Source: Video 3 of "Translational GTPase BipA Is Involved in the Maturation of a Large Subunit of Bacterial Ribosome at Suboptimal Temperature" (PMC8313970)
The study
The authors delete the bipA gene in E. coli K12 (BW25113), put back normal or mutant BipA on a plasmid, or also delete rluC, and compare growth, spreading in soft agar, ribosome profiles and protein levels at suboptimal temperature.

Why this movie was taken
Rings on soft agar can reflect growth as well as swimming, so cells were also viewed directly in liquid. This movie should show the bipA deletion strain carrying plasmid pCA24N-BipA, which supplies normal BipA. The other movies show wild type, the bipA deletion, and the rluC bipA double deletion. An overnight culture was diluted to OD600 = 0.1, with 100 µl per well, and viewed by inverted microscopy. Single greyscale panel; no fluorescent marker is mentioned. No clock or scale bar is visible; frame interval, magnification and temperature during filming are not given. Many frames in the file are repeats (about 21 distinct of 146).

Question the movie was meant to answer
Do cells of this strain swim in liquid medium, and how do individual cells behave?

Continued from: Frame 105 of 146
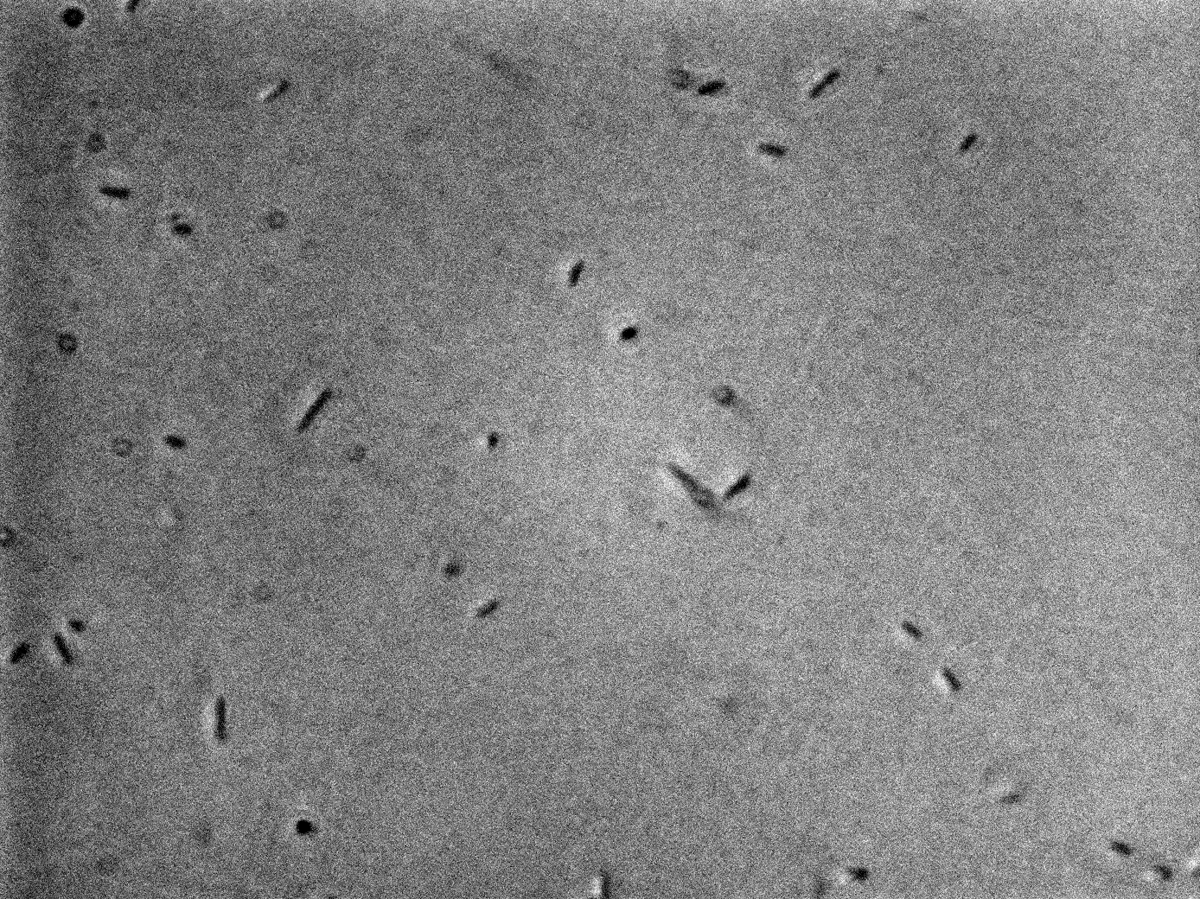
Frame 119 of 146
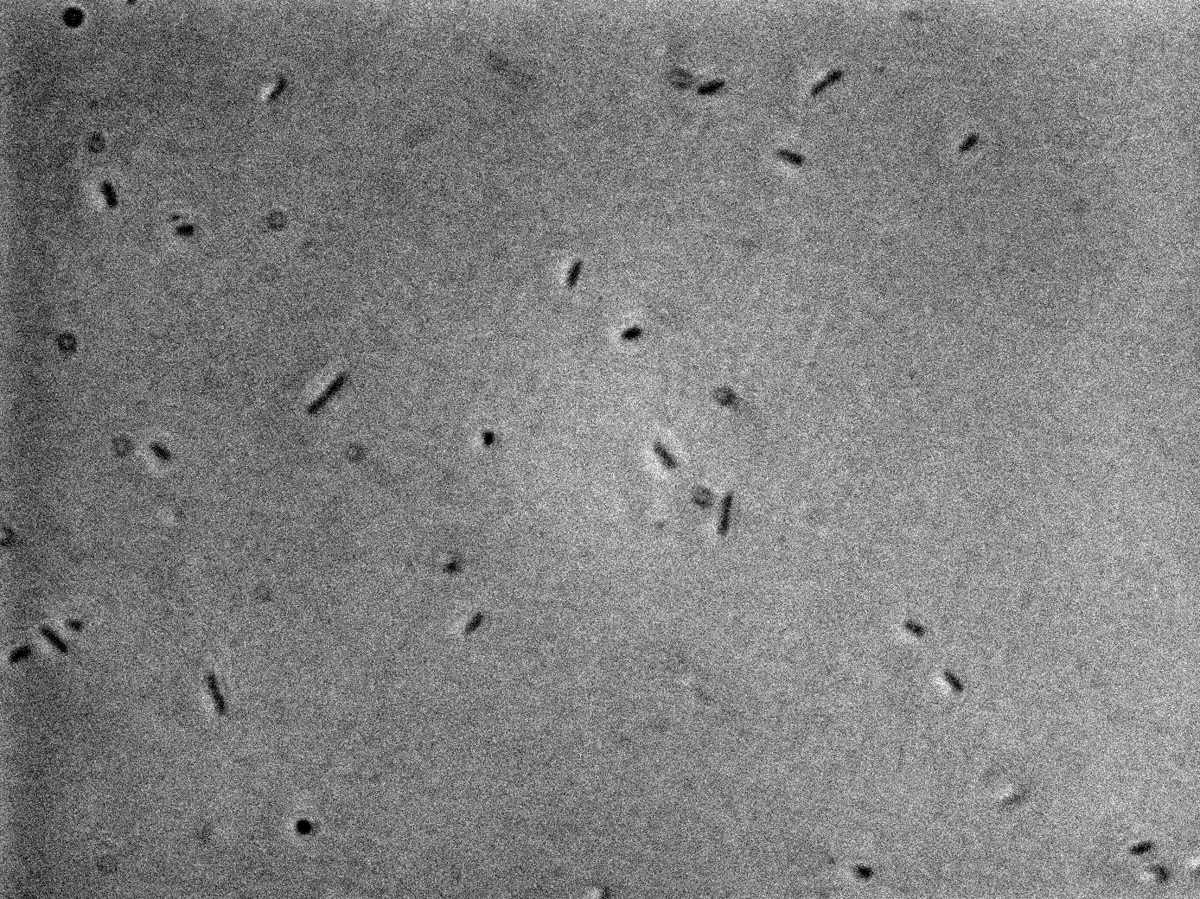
The short rod above the centre runs again, on a new heading. It first makes almost no progress while its body swings back and forth, then in the next step advances by about two-thirds of a length, roughly its former stride, along a line turned about 55 degrees clockwise from its earlier run. A run, a stop with turning and a new run is what a tumble would produce, as reversed motors return to counterclockwise rotation and the bundle re-forms; in other work the mean turn is about 62 to 68 degrees (PMC8291660). With filaments unseen and no clock, a motor pause with Brownian turning cannot be excluded.

The waisted rod keeps pivoting: its caught pole stays almost fixed while the free end sweeps clockwise, first by about 110 degrees, then by about 30. It looks short midway and long again afterwards, so the free end probably swung out of the plane and levelled. The neighbour has now moved clear along its axis, so pushing by it is an unlikely cause. A pole or flagellum stuck to the glass, with motors still turning, fits better.

The long rods to the side still run, advancing roughly half a length each. A short rod on the far side turns about 60 degrees in place, without reversing, as weak tethering or Brownian rotation could allow. Another tips to a dot and lies down again as it shifts. Many others hardly move.

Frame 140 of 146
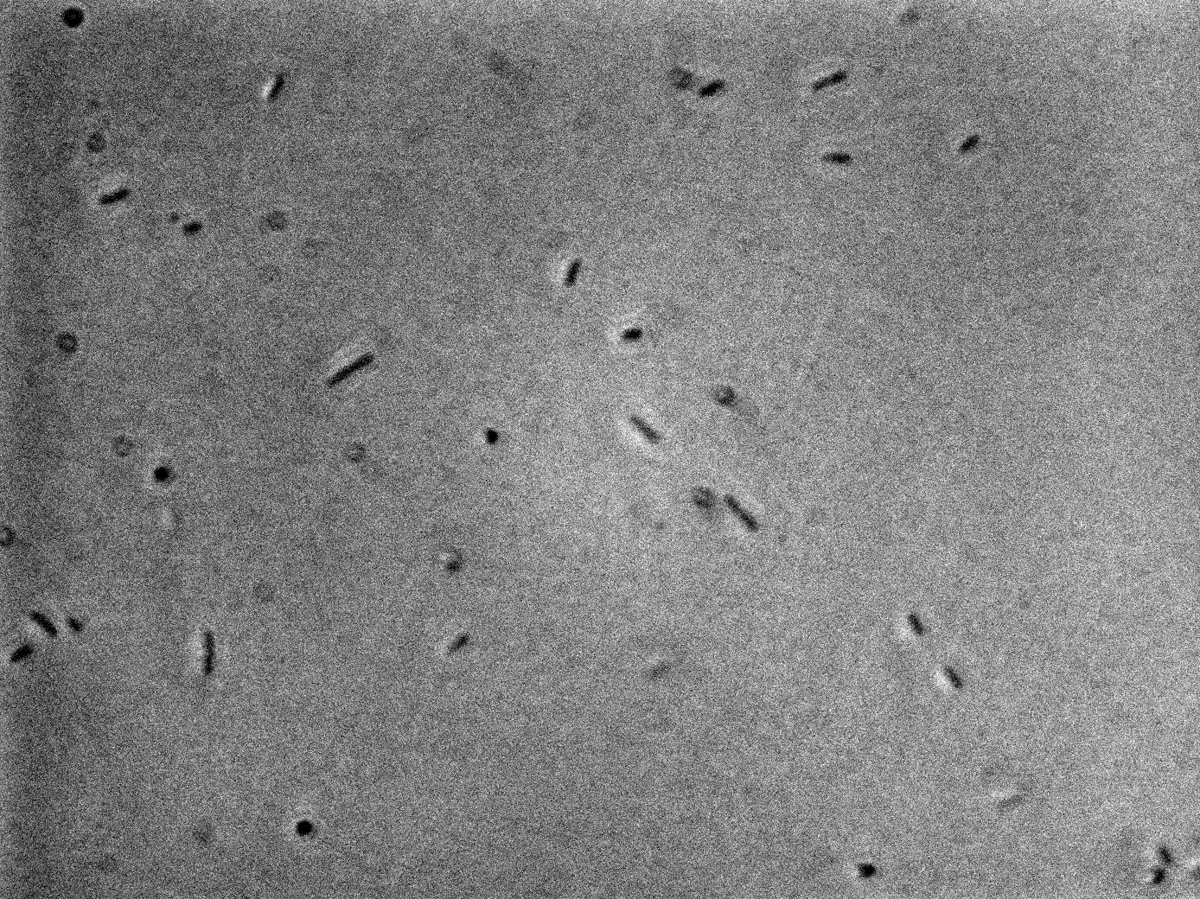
The waisted rod, still held by one pole, now turns back. The caught pole stays almost fixed while the free end sweeps counterclockwise by about 50 degrees, in three similar steps. The fixed point still favours a pole or flagellum stuck to the glass, and a motor switching direction could reverse a tethered cell. Brownian swinging about a loose attachment is also possible, so a one-way motor drive is less secure.

Free swimmers keep their headings. The short rod that had stopped and turned now makes the clearest run, gaining over one and a half lengths in three nearly equal steps along its new, straight line, so its propulsion has fully returned. The pivoting rod's former neighbour advances nearly one length while wobbling. The two long rods to the side gain roughly two-thirds and nine-tenths of a length, now both veering clockwise.

A short rod on the far side turns about a right angle in place, then stops, while another tips end-on. Motility remains mixed, and this movie alone cannot show how much depends on restored BipA.

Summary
E. coli swims when proton-driven motors turn flagella that bundle and push the cell in a run; reversed rotation loosens the bundle and causes a tumble. Here the filaments are unseen, so propulsion is inferred from body movement. From frame 1 to frame 140 about a dozen rods, short and long, travelled persistently in different directions while some seventeen others stayed in place. Long rods near one side kept advancing throughout. The short rod above the centre ran straight to about frame 77, slowed and turned in place around frames 84–112, then ran at its former stride on a heading about 50 degrees away (frames 119–140). One long rod ran steadily the opposite way to the waisted central rod and met it around frames 70–84. The waisted rod was then held by its leading pole: it swept clockwise about that pole to frame 119 and partly back by frame 140, while the other swam clear. Other cells rocked, turned or tipped end-on, as Brownian motion or surface attachment would allow. I saw no completed division.

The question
Yes, some cells very probably swim in liquid. Frames 1, 28, 70, 105 and 140 show the same rods gaining ground in nearly constant directions, several opposed to each other, which neither bulk flow nor Brownian motion explains well. Individual behaviour is mixed: smooth runs, wobbling advance, one run–stop–run with a new heading (84–140), turning in place, one apparent capture (84–140), and many nearly stationary cells, which could be stuck, inactive or unflagellated. The answer is clear for the presence of motility but partial overall: there is no clock or scale, so no speed, and nothing in the frames confirms the strain. The companion movies show directed swimmers too, roughly 14 in wild type, 11 in the deletion and 12 in the double deletion, against 12 here, with similar strides per image except a shorter one in wild type. The deletion field has more stationary cells (about 38, against 23 in wild type). Single fields with unmatched density, depth and unknown timing cannot assign a difference to BipA, but loss of BipA did not abolish swimming there.

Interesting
First, the short rod's stop and turn (84–112) looks like a tumble; its turn is close to the mean of about 62–68 degrees reported elsewhere (PMC8291660). Confidence is moderate: a motor pause with Brownian turning, or brief contact with the glass, could look alike. Timed imaging with labelled filaments would separate these.

Second, about five swimmers curve smoothly clockwise over the movie, including both rods that crossed; others run nearly straight or bend slightly the other way, and clockwise paths also prevail in the wild-type movie. Swimming along one glass surface could cause it, since body and bundle counter-rotate there; E. coli circles one way near a solid wall and the other way near a liquid–air surface (PMC4438609). The sense seen depends on the viewing side, so the surface cannot be named. Confidence is moderate to low; tracking cells at known heights would test it.

Third, two short rods change body angle repeatedly while their paths stay nearly straight (frames 1–140). An off-axis bundle could make the body wobble, though rotational diffusion might contribute. Confidence is low to moderate.

Fourth, the pivoting rod (84–140) is probably tethered to the glass by its leading pole or a flagellum, an early step toward attachment. The blurred shape beside it is a mark in the optics, present at the same place in every companion movie, so it is not what holds the cell. Confidence is moderate for the fixed pole and low for motor-driven turning; longer imaging and a motor-paralysed control would distinguish this from Brownian swinging.

